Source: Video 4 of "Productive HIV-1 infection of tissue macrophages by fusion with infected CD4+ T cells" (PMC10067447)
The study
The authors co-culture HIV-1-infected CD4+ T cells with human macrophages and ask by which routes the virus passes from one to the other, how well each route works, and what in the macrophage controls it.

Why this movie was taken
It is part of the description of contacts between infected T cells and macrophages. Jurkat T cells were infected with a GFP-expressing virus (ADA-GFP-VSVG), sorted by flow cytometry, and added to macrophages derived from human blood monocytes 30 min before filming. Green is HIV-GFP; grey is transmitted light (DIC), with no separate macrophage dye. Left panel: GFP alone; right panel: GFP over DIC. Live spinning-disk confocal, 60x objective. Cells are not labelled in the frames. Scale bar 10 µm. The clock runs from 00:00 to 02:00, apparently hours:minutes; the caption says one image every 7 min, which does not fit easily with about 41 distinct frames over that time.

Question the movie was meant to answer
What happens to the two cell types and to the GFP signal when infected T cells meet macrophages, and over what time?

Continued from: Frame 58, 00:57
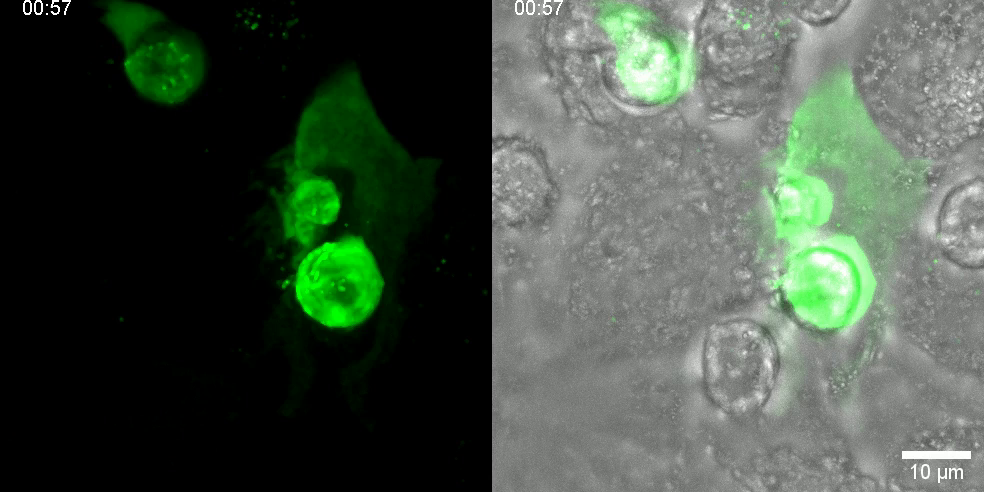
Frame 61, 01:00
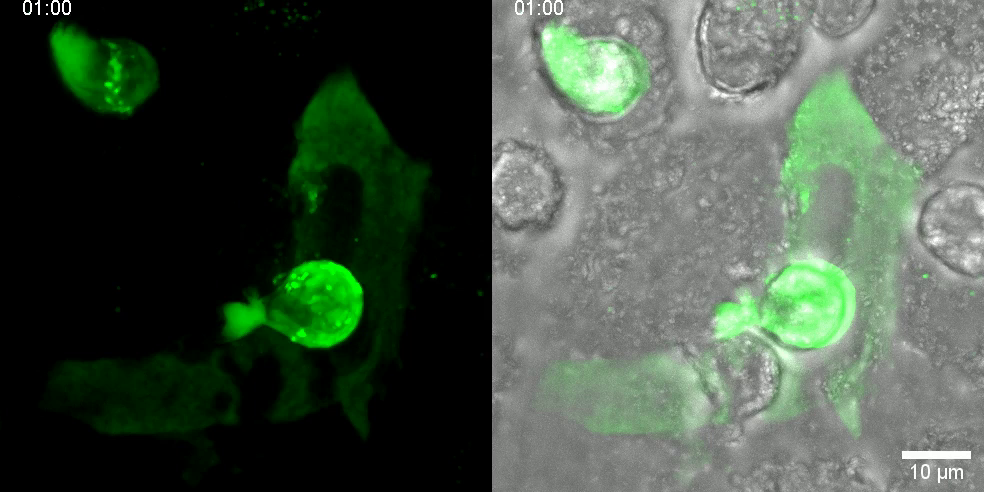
The macrophage goes on receiving the fused T cell's contents, and the transfer now looks nearly complete. The bright 6 µm body and its ragged material have collapsed to a small punctate remnant, as expected of a residual GFP-filled compartment draining inward. Diffuse GFP strengthens in the recipient's lower extensions and fills a flat region nearly 30 µm long that was dark at 00:57. The recipient now holds a total comparable to what the T cell carried before, so little was lost.

The flat region filled after the main body and is still only about 40% as bright as the pointed upper end. It may be thinner, or GFP may still be reaching it through a narrow link. The gap beside the lower round cell hides any bridge, so a second recipient joined by fusion cannot be excluded.

The elongated dark zone beside the remnant keeps a little signal, unlike the empty notch lower down, so it lies within the cell and may be a nucleus or a thin region.

The punctate cell moves about 4 µm and extends a necked, puncta-poor lobe but stays bright, so it has not fused. The lower round cell remains unfilled. The dimmer cell crawls about 7 µm, taking its extension along and leaving no diffuse GFP behind, so that extension was its own protrusion.

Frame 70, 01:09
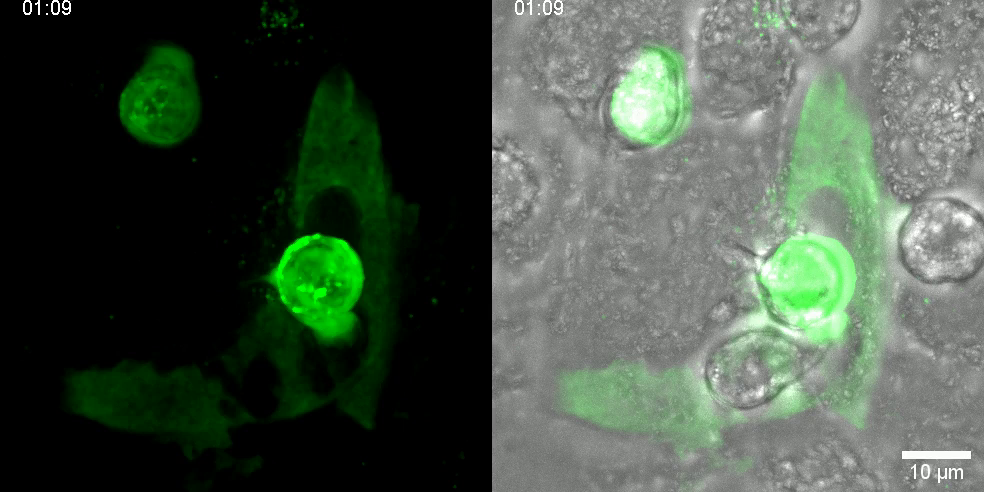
The fused macrophage now acts as one cell: the T cell's cytoplasmic GFP persists throughout it for 9 minutes without net loss, arguing against leakage after lysis, and is still evening out inside it. The lower flat region brightens by about a third between 01:00 and 01:06 while the upper end dims slightly. A thin GFP-filled band now seems to join the main body to that region past the round cell, so diffusion through a narrow link probably explains the delay and weakens the second-recipient alternative. The dark zone has become a sharply edged oval, more consistent with a nucleus than with a merely thin region. The macrophage's upper end narrows and its flanks draw in, probably by retraction.

The punctate remnant breaks up by 01:03, and faint puncta, already lying along the nearby flank, increase and scatter beyond it by 01:09. They could be Gag-rich membrane or virus particles from the donor's surface, on retraction fibres or a neighbouring cell.

The punctate cell withdraws its necked lobe, protrudes from several sides in turn and remains bright: contact with the recipient has not produced a second fusion. The lower round cell stays unfilled. The dimmer cell rounds, re-extends and moves about 9 µm, leaving no diffuse GFP behind.

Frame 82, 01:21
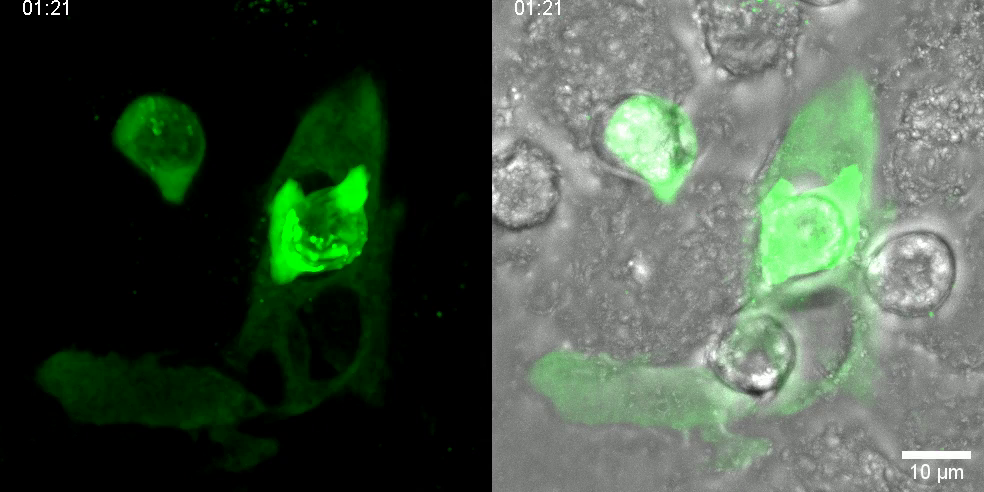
The fused macrophage stays alive as a single motile cell, holding the T cell's GFP 24 minutes after fusion. Its lower flat region advances about 4 µm and becomes smooth-ended, probably by actin-driven spreading, while its upper body bends. The GFP-filled band around a dark oval, now fully exposed as the T cell moves off it, runs clearly into that region, further favouring one recipient. The oval, about 10 by 14 µm in all and smooth in DIC, is divided by a thin GFP-positive strand. It keeps a trace of GFP, unlike the empty notch beside it, so it probably lies within the cell as a vacuole or nucleus rather than being a gap between arms.

The donor-derived puncta beside the flank become fewer by 01:21, through detachment, uptake or loss of focus.

The punctate cell makes and withdraws a thick lobe and a ragged process, then by 01:21 sits about 7 µm farther up the recipient with two bright horns. It remains bright and distinct, so prolonged overlap alone is not enough for fusion. The two nearby round cells stay unfilled. The dimmer cell alternates rounding and stubby protrusions, and another infected cell briefly enters the field at 01:18.

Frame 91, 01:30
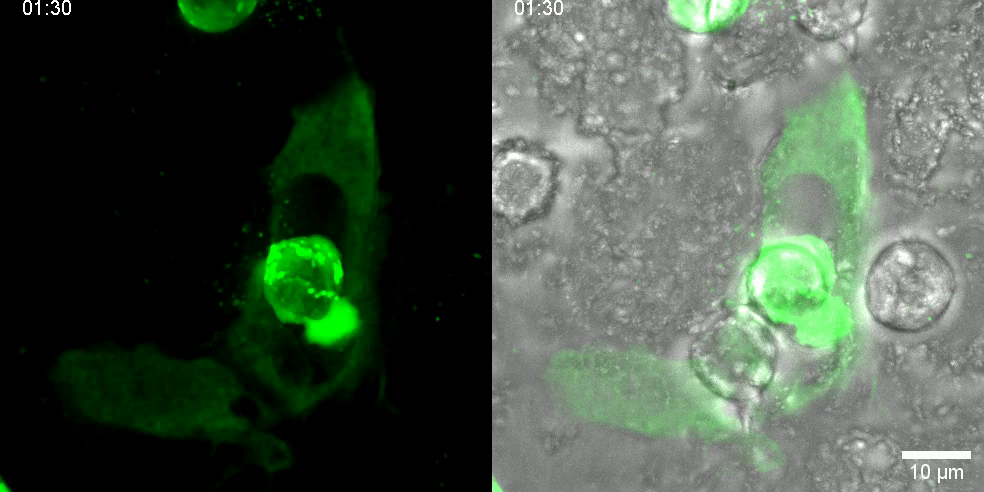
The fused macrophage still holds its diffuse GFP 33 minutes after fusion, while the punctate T cell on it crawls on without fusing. The macrophage's upper flank draws in and a fine thread trails from its tip, probably a retraction fibre. Its lower flat region, which had advanced, now pulls back about 2 to 3 µm.

The punctate cell swaps a crescent and spike for a wedge by 01:27. It then moves about 6 µm down the macrophage behind a thick, puncta-poor lobe, exposing a smooth oval about 10 µm wide that excludes GFP. This may be a nucleus, but free GFP normally enters nuclei, so a vacuole remains possible unless the GFP is on a larger protein. The lower oval is now narrower and partly covered by the lobe.

Faint puncta reappear beside the flank, so loss of focus probably explains some of their earlier disappearance. The lower round cell extends a thin process but stays unfilled. The dimmer cell travels about 20 µm, mostly out of view, leaving no diffuse GFP behind.

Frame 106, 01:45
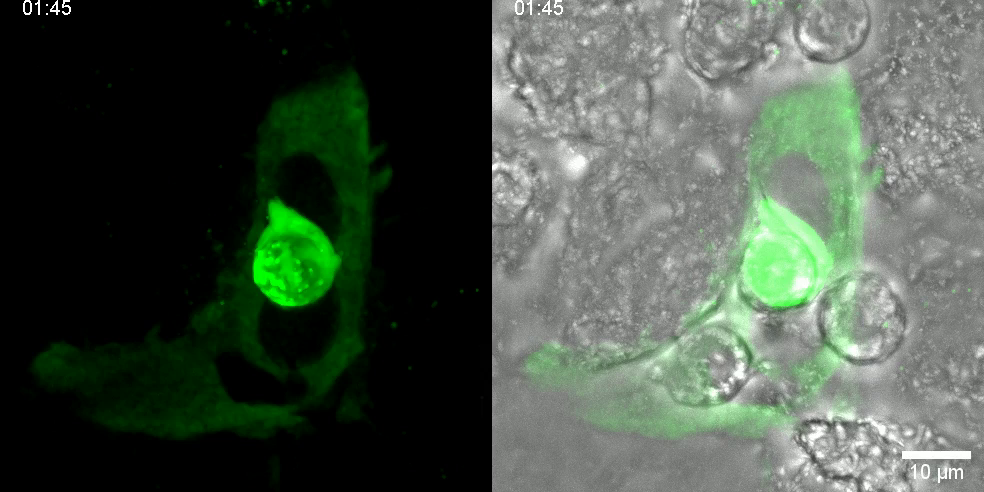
The fused macrophage still holds its diffuse GFP 48 minutes after fusion and is spreading and remodelling as one cell. Its pointed upper end becomes blunt and about 5 µm wider, its lower region regains about 3 µm, and short fingers appear on one flank. A GFP-filled sheet now joins body and lower region on the far side of a small dark notch, which opens into an angular gap about 12 µm long. This further weakens the second-recipient alternative.

The two smooth ovals keep their shape as the gap changes. They could be a macrophage and a donor T-cell nucleus excluding a large GFP fusion protein, but vacuoles remain possible without a DNA dye.

The punctate cell stays almost in place, cycling through lobes and points before rounding up with one wedge. It remains bright, so it has not fused. One GFP-negative round cell moves about 8 µm onto the macrophage's flank; both nearby round cells show no clear filling. The dimmer cell has left view.

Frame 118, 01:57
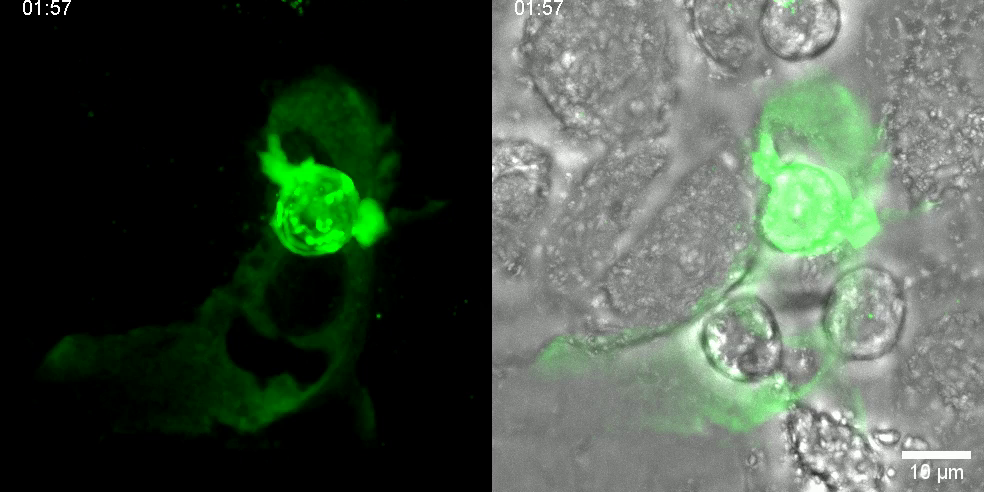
The fused macrophage keeps its bounded diffuse GFP an hour after fusion while it retracts and remodels, so it remains intact and motile. Its upper end changes from angular to domed, the lower arm narrows and a fine thread trails from one flank, probably a retraction fibre. Its lower region dims by about a quarter, but the upper end does not, and the GFP summed over the whole cell is back at its level of 01:36 to 01:42. Thinning or a change in focus of the lower arm therefore explains the dimming better than bleaching or slow GFP loss.

The angular gap widens to about 15 µm. The lower GFP-negative round cell, which polarises and rounds up again, now overlaps it with a small granular body, so they may be wedged there. The lower smooth oval persists as the gap changes, favouring a nucleus or vacuole over another gap.

The punctate cell pushes out and withdraws lobes on different sides, then moves about 5 µm up the macrophage after 01:54, with a ragged process and a knob. It stays bright, so this prolonged overlap has still not led to fusion. Another infected cell enters at 01:48 and leaves by 01:51.

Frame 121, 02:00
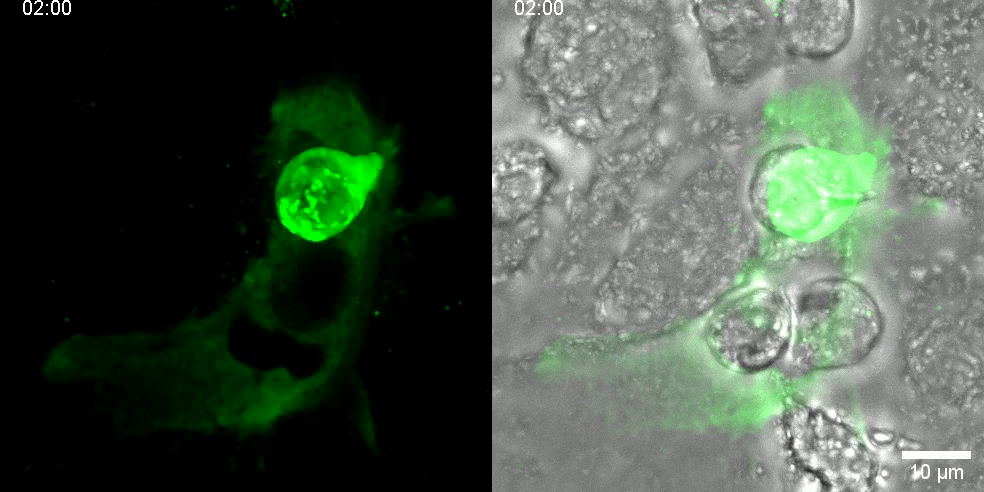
The fused macrophage ends the recording intact, holding its donor's diffuse GFP 63 minutes after fusion. Its domed upper end becomes squarer, and the fine thread on its flank now ends in a small fan. That fan suggests an active protrusion or an adhesive foot, so my reading of the thread as a plain retraction fibre looks less secure.

The punctate T cell on top withdraws its ragged process and knob, rounds up, moves about 2 µm and pushes out one puncta-poor wedge. Its puncta form a winding chain and line the margin opposite the wedge, but such arrangements have not lasted. It stays bright, so it still has not fused.

One GFP-negative round cell moves about 5 µm to press against the other. The angular gap and smooth oval barely change, so this cell's position does not shape them. The GFP over it probably belongs to the macrophage arm below.

Over two hours, then, many contacts yielded one probable fusion, completed within minutes.

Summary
HIV-infected T cells display viral envelope protein that can bind CD4 and CCR5 on macrophages; in other work they fuse with macrophages into multinucleated cells (PMC12064042). From 00:00 to 00:54 the infected T cells crawled over their neighbours, extending and withdrawing protrusions within minutes, probably by actomyosin. These contacts left no detectable diffuse GFP in the cells touched. At 00:57 the angular infected T cell had lost its compact body, and dimmer diffuse GFP outlined a large, smooth, flat cell, probably a macrophage beneath it. A residual body still held about 30% of the visible signal; it shrank to a remnant by 01:00 as GFP reached the recipient's lower region, which went on brightening until about 01:06. The recipient ended with a total comparable to what the T cell had held, and this varied by only about 10% until 02:00. Rapid, nearly conserved dilution into a bounded, motile cell favours fusion over lysis, engulfment or a lasting leak. A second, punctate infected T cell moved over it for about an hour, changing shape but keeping its GFP. Other recognisable macrophages gained no diffuse GFP.

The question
Partly answered. One infected T cell very probably merged with a macrophage: it is intact at 00:54, most of its GFP has moved by 00:57, and the recipient is filled by 01:00, evened out by about 01:06 and intact at 02:00. By the clock, bulk transfer took less than 6 minutes, after nearly an hour of filming; the caption's 7-minute interval would allow up to 14. Most contacts were brief, and the punctate T cell's long overlap produced no fusion. In a companion movie of this study, hours of contact leave puncta over a macrophage but no diffuse fill, so contact or particle transfer alone looks different. This movie does not show pore opening, when the decisive contact began, or the recipient's identity by marker. One event gives no frequency, and the puncta cannot establish virus transfer or productive infection.

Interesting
1. One infected T cell fused while another, on the same recipient for about an hour, did not. The one that fused had weaker puncta. In other work, immature Gag assembling at the membrane traps envelope protein in a poorly fusogenic state (PMC6950393), so the punctate cell's Gag may restrain it; lowered CD4 on the fused macrophage or lack of true membrane contact are alternatives. The non-fusion is fairly clear, the cause speculative. Test surface CD4, CCR5 and Env, compare donors by puncta content, and image in 3D.

2. Smooth ovals within the recipient nearly exclude GFP but keep a trace of it, unlike the empty gap beside them, and one persists as that gap changes shape. They could be nuclei excluding a large GFP-tagged viral protein, or vacuoles. Confidence in exclusion is high, in identity low. Label donor and macrophage nuclei separately, and membranes.

3. Cytoplasmic GFP drained in stages: a bright body remained at 00:57 and nearly vanished by 01:00, the lower region filled after the upper, and puncta gathered beside the flank from about 01:00. A narrow pore and a narrow link within the recipient might each delay mixing, and Gag-rich donor membrane might stay behind. This is tentative. Image in 3D every few seconds with separate membrane, cytosol and Gag labels.

